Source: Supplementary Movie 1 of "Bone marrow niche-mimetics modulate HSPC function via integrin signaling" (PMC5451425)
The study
The authors culture human CD34+ hematopoietic stem and progenitor cells (HSPCs), isolated from mobilized peripheral blood of healthy donors, on cell-free extracellular matrix (ECM) left by a decellularized human mesenchymal stromal cell line (SCP-1). They study how the cells interact with this bone marrow-like matrix and what integrins do in it.

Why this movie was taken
It compares adherent HSPCs after 5 days on ECM, with non-adherent cells washed off. Cells were pre-incubated for 1 h with control IgG (left, "IgG") or a function-blocking antibody against integrin αVβ3 (right, "α-INTαVβ3"). Live transmitted-light imaging on an inverted microscope, without fluorescent markers; the textured background is presumably the ECM. Coloured dots and lines are overlaid cell-tracking marks; the colours appear only to tell tracks apart. Images were taken every 30 s for about 40 to 45 min (the paper gives both figures). No clock or scale bar is visible in the frames seen; many movie frames are repeats.

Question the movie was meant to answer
How do adherent HSPCs look and behave on the ECM over time, and does the antibody treatment make any difference?

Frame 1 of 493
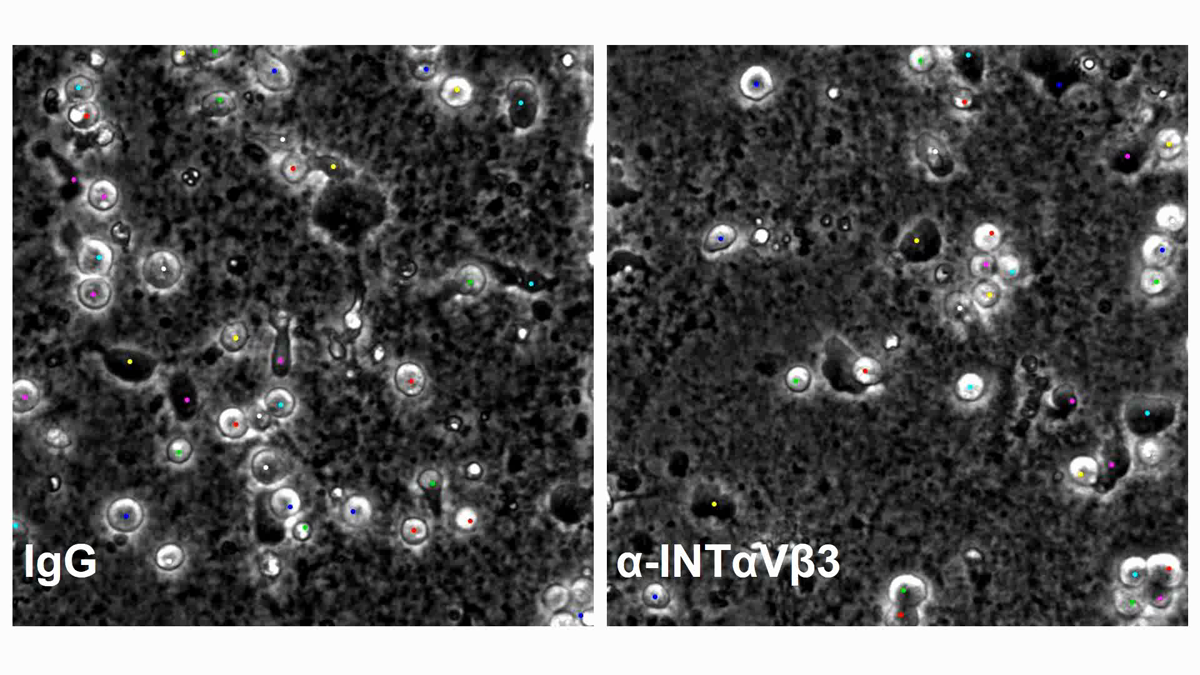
Human HSPCs are sitting on a marrow-like matrix whose stromal makers have been removed, so what they hold on to is mostly deposited protein and one another. In such matrices, integrins typically bind ligands such as fibronectin and link them to actin, letting a cell grip, spread and pull itself along. αVβ3 recognises RGD-containing ligands, and blocking it asks how far adherent cells depend on it for shape and movement, or whether other receptors, such as β1 integrins, suffice.

The adherent population is already mixed in both conditions. Many cells are round and refractile, so they stand tall with probably little contact area. Others are phase-dark and flattened or elongated, either spread thin on the matrix or partly beneath it; this view cannot separate the two. In the IgG control, several dark cells are polarised, including one with a long body narrowing to a small bright knob, resembling the uropod of a migrating leukocyte, though direction needs later frames. With αVβ3 blocked, dark, spread cells persist beside round cells, some in tight clusters that could reflect division or cell–cell adhesion. Blockade has therefore not abolished attachment or spreading here, but one still frame cannot show whether motility differs.

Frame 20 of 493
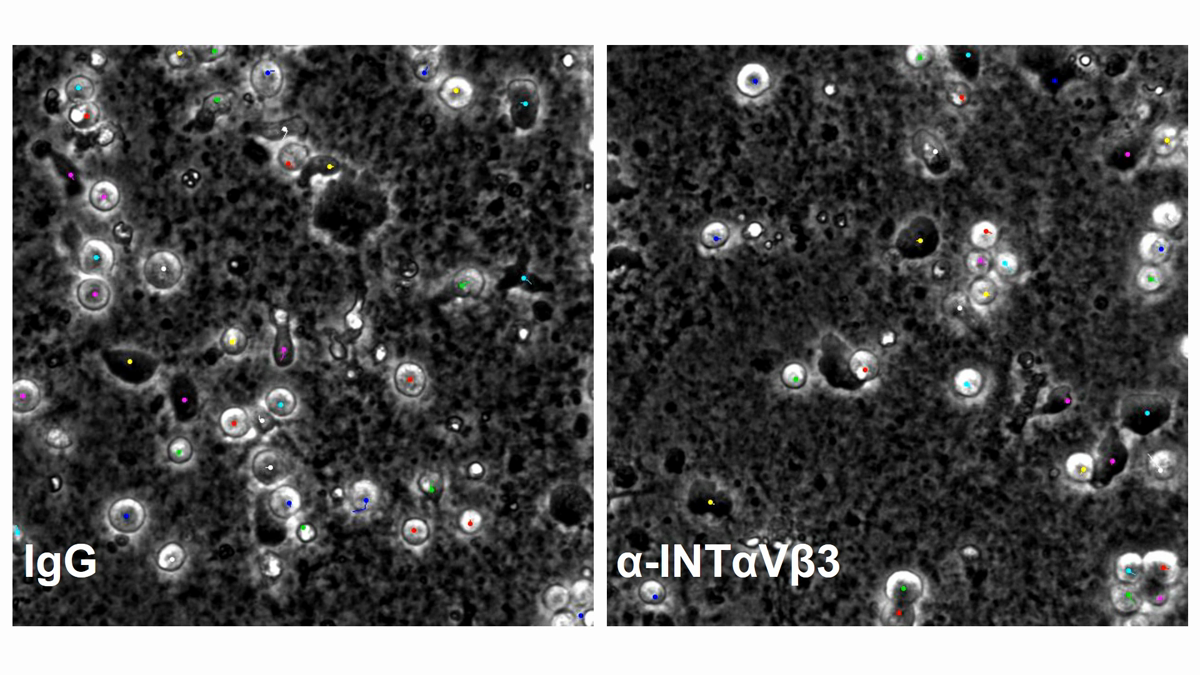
Over this short interval, roughly one and a half to two minutes by frame count, the HSPCs mostly hold their places while some reshape and start to protrude. This suggests active cortical actin and myosin on fairly stable anchorage. In the IgG control, one round cell shifts by about half its diameter. An oval cell near the upper edge pushes out a low, dark protrusion, and the dark cell beside the large spread one bends and sends a hooked front between that cell and its round neighbour. Elsewhere, the dark cell at the end of an elongated pair becomes shorter and more irregular.

With αVβ3 blocked, a small dark cell changes from rounded to tapered, an oval cell rounds up, and a bright cell on the edge of a large spread one broadens but hardly moves. Most other displacement here is a small common shift, so it is drift rather than crawling. Remodelling therefore persists under blockade, plausibly through other receptors, but the interval is too short to compare speeds.

In the control cell with the knob, the body shortens slightly toward a nearly stationary knob, so my uropod reading is weaker; an anchored protrusion is equally possible.

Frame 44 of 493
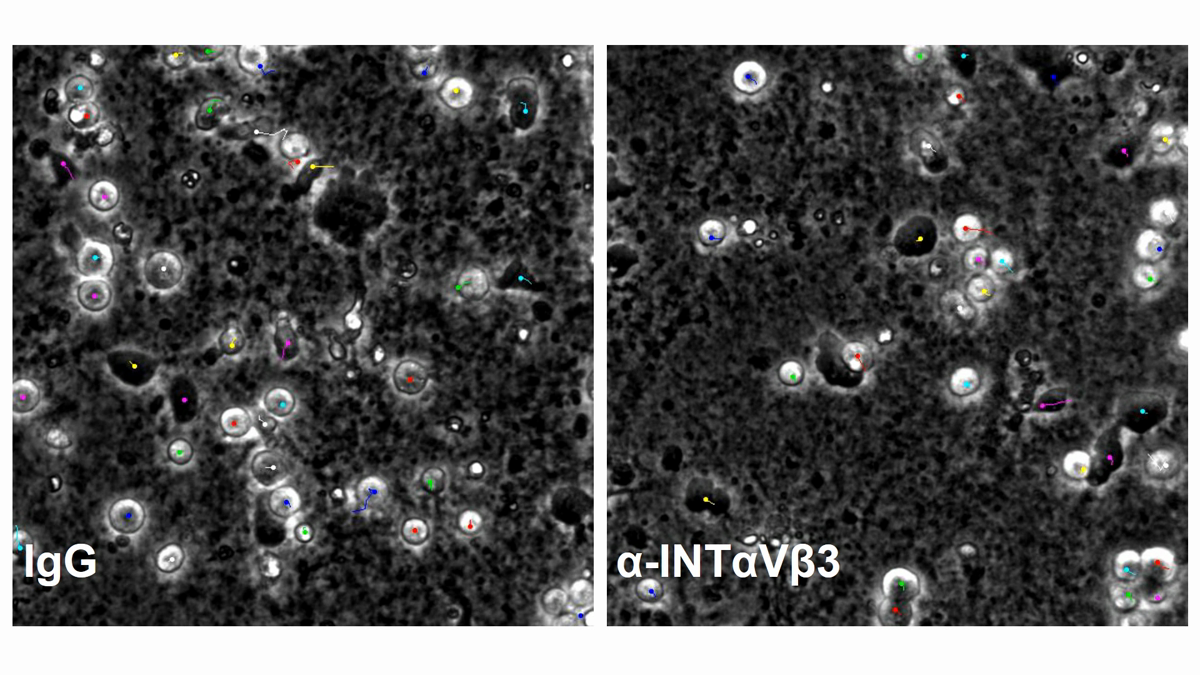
Adherent HSPCs are now crawling as well as reshaping, including under αVβ3 blockade, so that integrin is not indispensable for movement here. Over about two minutes, the blocked small tapered cell stretches and moves steadily toward the neighbouring irregular structure, probably by actin-driven extension coupled to rear contraction. The uppermost cell of the small cluster shifts away by roughly half its diameter, well beyond the shared drift, yet stays round and refractile. It may be using a small, weakly adherent contact, but being passively displaced remains possible.

In the IgG control, the dark cell beside the large spread one lengthens as it slips between that cell and its round neighbour, with its front pointing into open matrix. A pale, flat, elongated cell on that neighbour's far side moves away. The knobbed cell compacts further as its body draws up to the knob, favouring an anchored protrusion over a trailing uropod. Most cells in both conditions stay nearly in place, so a few active cells cannot yet reveal a treatment difference.

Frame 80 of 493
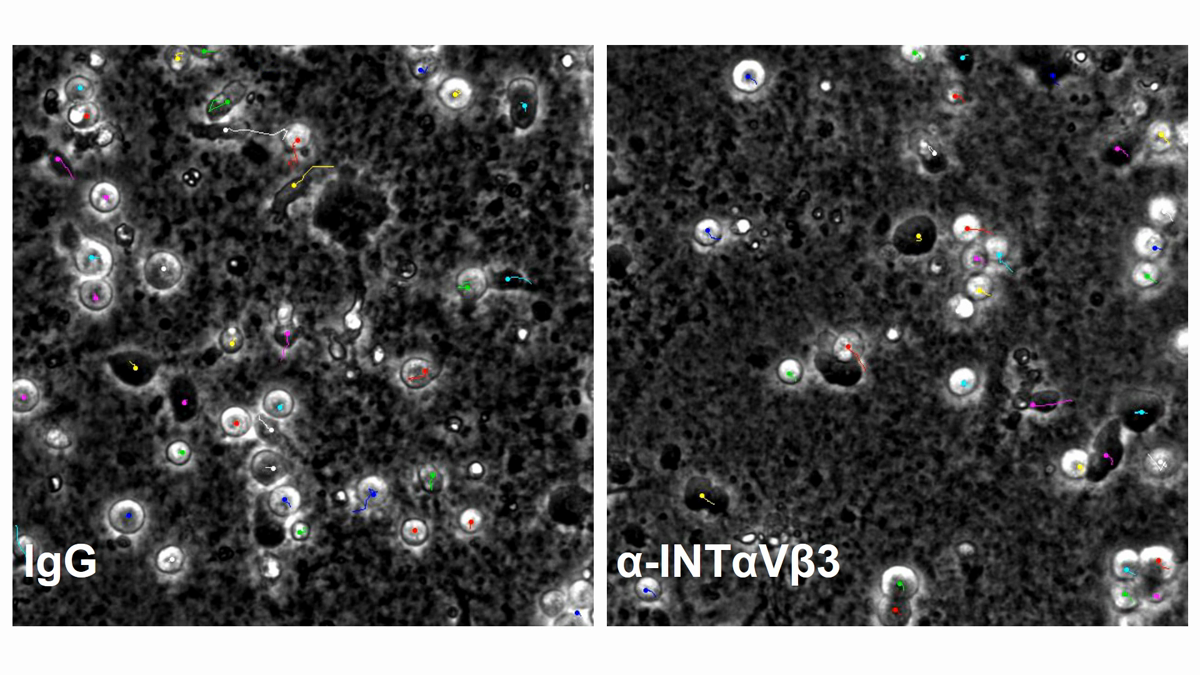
The HSPCs that crawl do so as elongated, low-lying cells, while most round cells stay near their positions over roughly three minutes. In the IgG control, the dark cell that slipped past its round neighbour advances steadily over open matrix, stretches and ends with a forked tip, as if testing two protrusions. The large spread body it left becomes more ragged and granular, so it may be a cell thinning out or a gap in the matrix. The elongated cell on the neighbour's far side continues away and slides alongside an oval cell, and another dark cell narrows as it reaches a round one. Actin-driven protrusion with rear contraction is the likely engine.

With αVβ3 blocked, the tapered cell reaches the irregular structure, having advanced less than the leading control cells. The bright cell on the large spread one shifts across it, while the spread cell beneath begins to draw in its long corner. In the cluster, the lowest member becomes rounder and strongly refractile, and another shifts by about half its diameter toward the uppermost one. These contrasts involve too few cells to credit to the antibody.

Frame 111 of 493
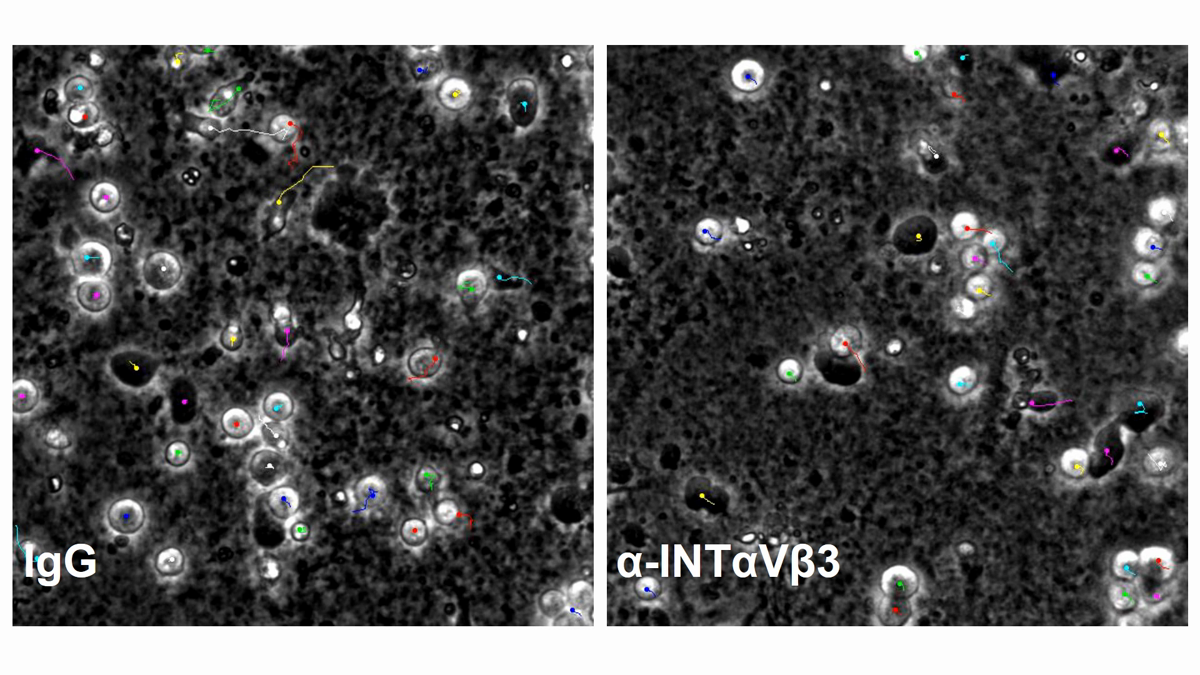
Motility is intermittent in the HSPCs, with individual cells switching between holding, reshaping and crawling on the matrix. In the IgG control, a bright round cell low in the field barely moves at first, then crosses roughly one diameter toward a round neighbour while becoming less circular. This qualifies my earlier contrast: looking round does not rule out displacement, perhaps because a small contact or protrusion lies hidden beneath the cell.

The control cell with the forked tip keeps advancing but loses the fork and compacts, its leading end becoming rounded and bright. Retraction of one protrusion and contraction of the rear could explain this. Another dark control cell moves clear of its earlier position, and a tapered dark projection emerges beside a round cell, perhaps its own or from the dark cell touching it.

With αVβ3 blocked, the tapered cell nearly stalls at the irregular structure, though one cluster member shifts and a dark cell lengthens. The blocked field looks quieter now, but contact with an obstacle, chance pauses or different starting cells could also explain that.

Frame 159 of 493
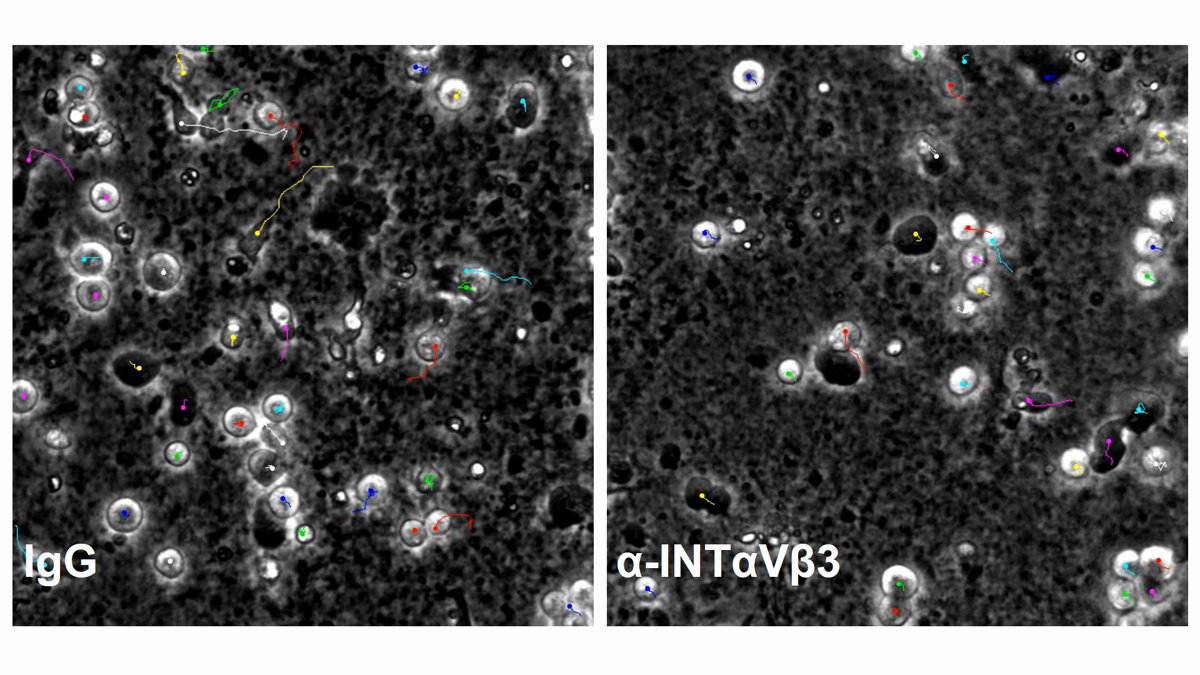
Low, spread HSPCs in the IgG control keep crawling and now work their way past other cells over roughly four minutes. One dark cell slowly presses against a round neighbour, then in the last part of the interval appears as a ragged dark front on its far side, while the neighbour loses its clean round outline. It has probably pushed beneath, between cell and matrix, though a simultaneous protrusion from the neighbour could look similar.

The formerly forked control cell broadens its front again, then narrows and advances about a cell length: likely cycles of actin-driven spreading and contraction. The elongated cell also moves on, the oval cell beside it becomes much less refractile, and the round cell low in the field reaches its neighbour.

With αVβ3 blocked, the tapered cell remains stalled and most cells only make small shifts or reshape. The quieter field has persisted, consistent with αVβ3 supporting sustained crawling, but different starting cells could also explain it.

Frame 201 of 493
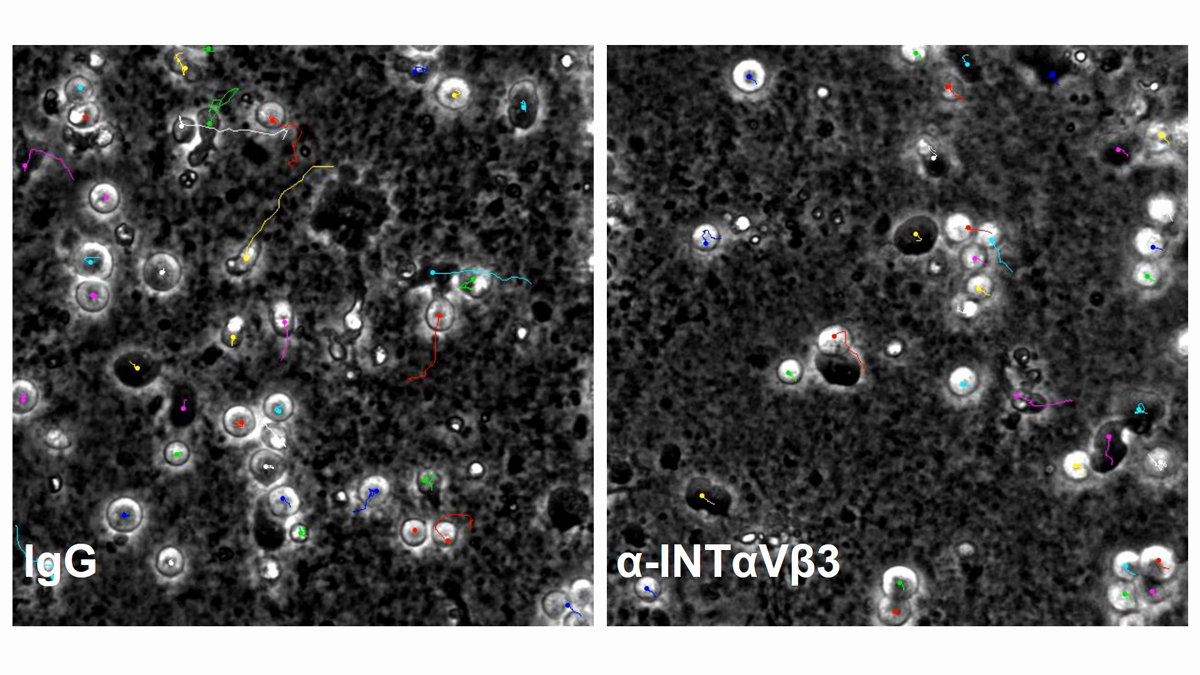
An HSPC in the IgG control completes its passage past a neighbour over roughly three and a half minutes. The dark crawling cell clears the far side, while the cell it passed stays put and becomes strongly refractile again. This supports my reading that it squeezed underneath, lifting and then releasing a still-anchored neighbour. The round control cell below advances toward them behind a dark projection, steadily closing the gap. This strengthens the idea that round-looking cells can move using a low, actin-driven protrusion.

Motility also switches off. The formerly forked cell reaches a small dark body, slows, shortens and brightens, and the leading elongated cell rounds up while the oval cell beside it becomes dark and irregular. Loss of protrusion and adhesion, with cortical contraction, probably drives such rounding.

With αVβ3 blocked, the tapered cell creeps slightly farther along its obstacle and the bright cell on the large spread one becomes rounder; most others hold position. The lower activity persists, but starting cell state remains a possible cause.

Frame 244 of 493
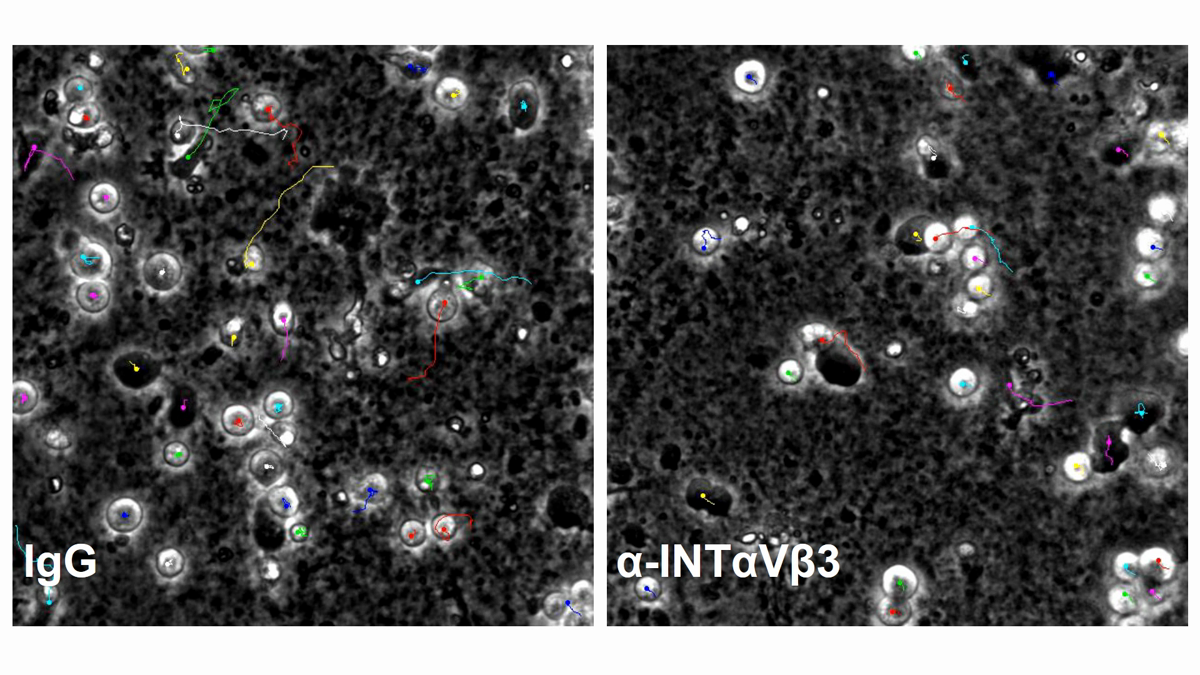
HSPCs with αVβ3 blocked now move cell over cell, which weakens my picture of a persistently quiet field. Over roughly three and a half minutes, the upper cluster cell crosses about its own diameter, mostly in a single burst of a minute or so, and comes to overlap the edge of a dark spread cell, while the next cluster member follows into the vacated space. Both stay round and refractile, so they may be using small hidden contacts, or pulling on neighbouring cells through receptors the antibody leaves free; passive dragging is less likely but possible. The bright cell on the large spread one loses its round outline and becomes lobed, mostly late in the interval, probably through actin-driven protrusion or blebbing. The tapered cell keeps working in among the refractile bodies of its obstacle, by a little under half a diameter.

In the IgG control, the irregular dark cell beside the rounded leader resumes crawling as an elongated body. The passing cell slows, and the formerly forked cell stays stalled and compact. The advancing round cell meets the previously passed cell, which loses its refractile outline again, perhaps as it is undercut or spreads. Activity therefore shifts among cells in both conditions.

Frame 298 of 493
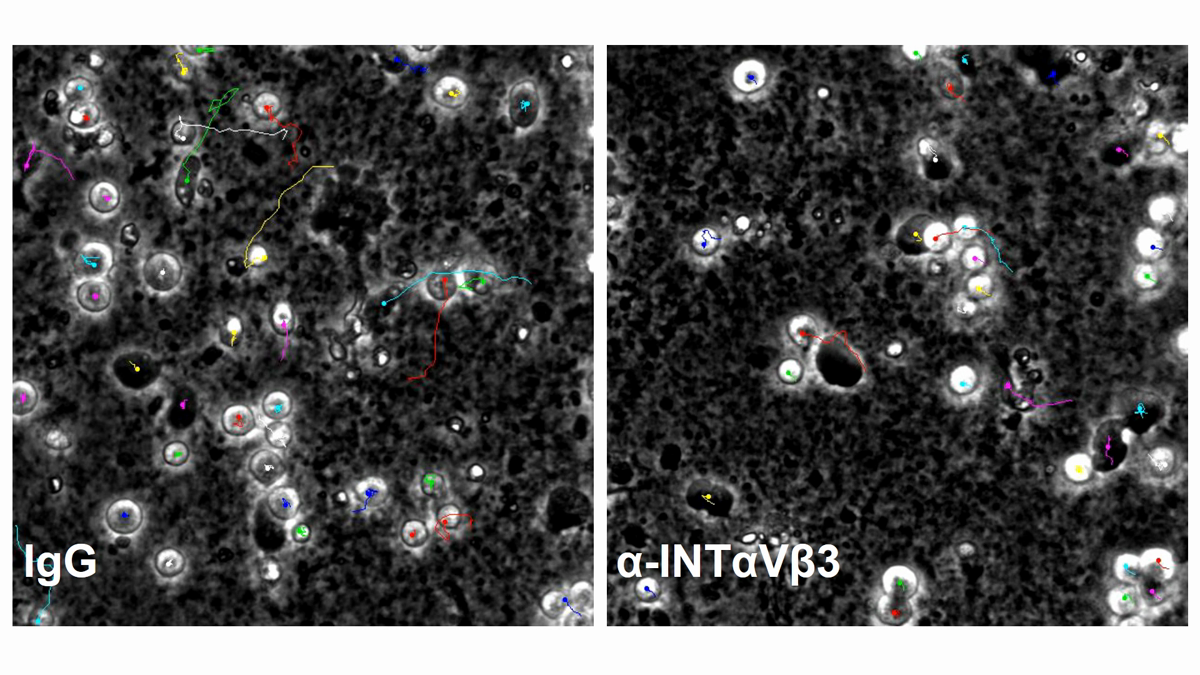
Migrating control HSPCs renew their crawling over roughly four and a half minutes. The cell that had passed beneath its neighbour advances by more than a diameter as a low, dark body, fastest mid-interval, so its earlier slowing was a pause. The round cell behind it moves up beside the passed cell, which stays in place. The irregular dark cell pulls away from the rounded leader as a spindle, suggesting protrusion coupled to rear release. In contrast, the formerly forked cell backs slightly away from the small dark body, dims, and ends rounded and bright, consistent with withdrawn protrusions and cortical contraction.

With αVβ3 blocked, the lobed cell leaves the large spread cell's edge and becomes rounder beside another cell. Its lobes therefore more likely reflected active translocation than blebbing in place, using remaining matrix or cell–cell receptors. The tapered cell is no longer simply stalled: its body gains little ground, but it probably sends a long, dark process along the far side of its obstacle, so protrusion continues without much net travel. The overlapping cluster cells hold position. Longer runs are still mainly in the control, but cell-state differences remain an alternative explanation.

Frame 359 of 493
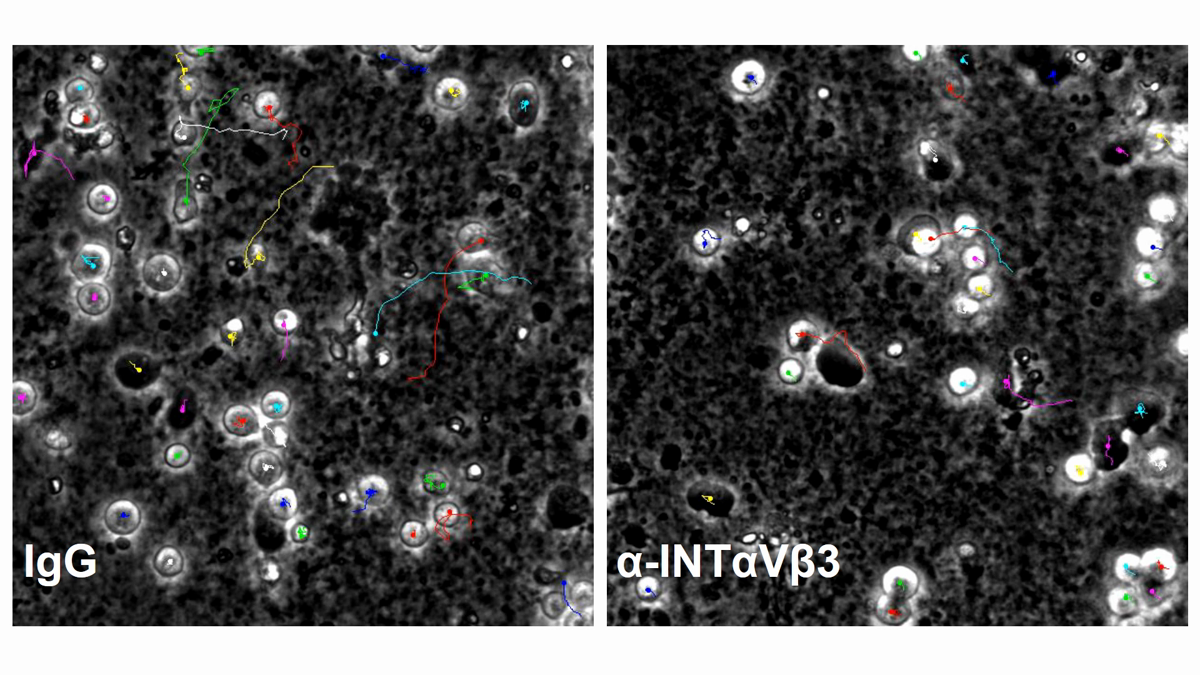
A second control HSPC now works its way past the same anchored neighbour, so passing other cells is not peculiar to one migrant. Over roughly five minutes, the round cell beside that neighbour loses its clean outline, slides along its flank and ends beyond it as a paler, broader body, while the neighbour barely moves. Flattening before displacement suggests actin-driven spreading gave it more grip on the matrix.

The earlier passing cell turns and slows alongside a group of refractile bodies, and the spindle moves a short way, then becomes paler and blunter at its front. The formerly forked cell stays put but dims, perhaps flattening again. Near the upper edge, another control cell extends into view, and a low, dark cell emerges from beside the refractile group at the bottom corner.

With αVβ3 blocked, the upper cluster cell creeps farther over the dark spread cell, so its hold was temporary. The tapered cell's dark process lengthens along the obstacle and then shortens again, and the translocated round cell stays nearly still. Longer displacement remains concentrated in the control, consistent with αVβ3 supporting migration, but cell state could still explain it.

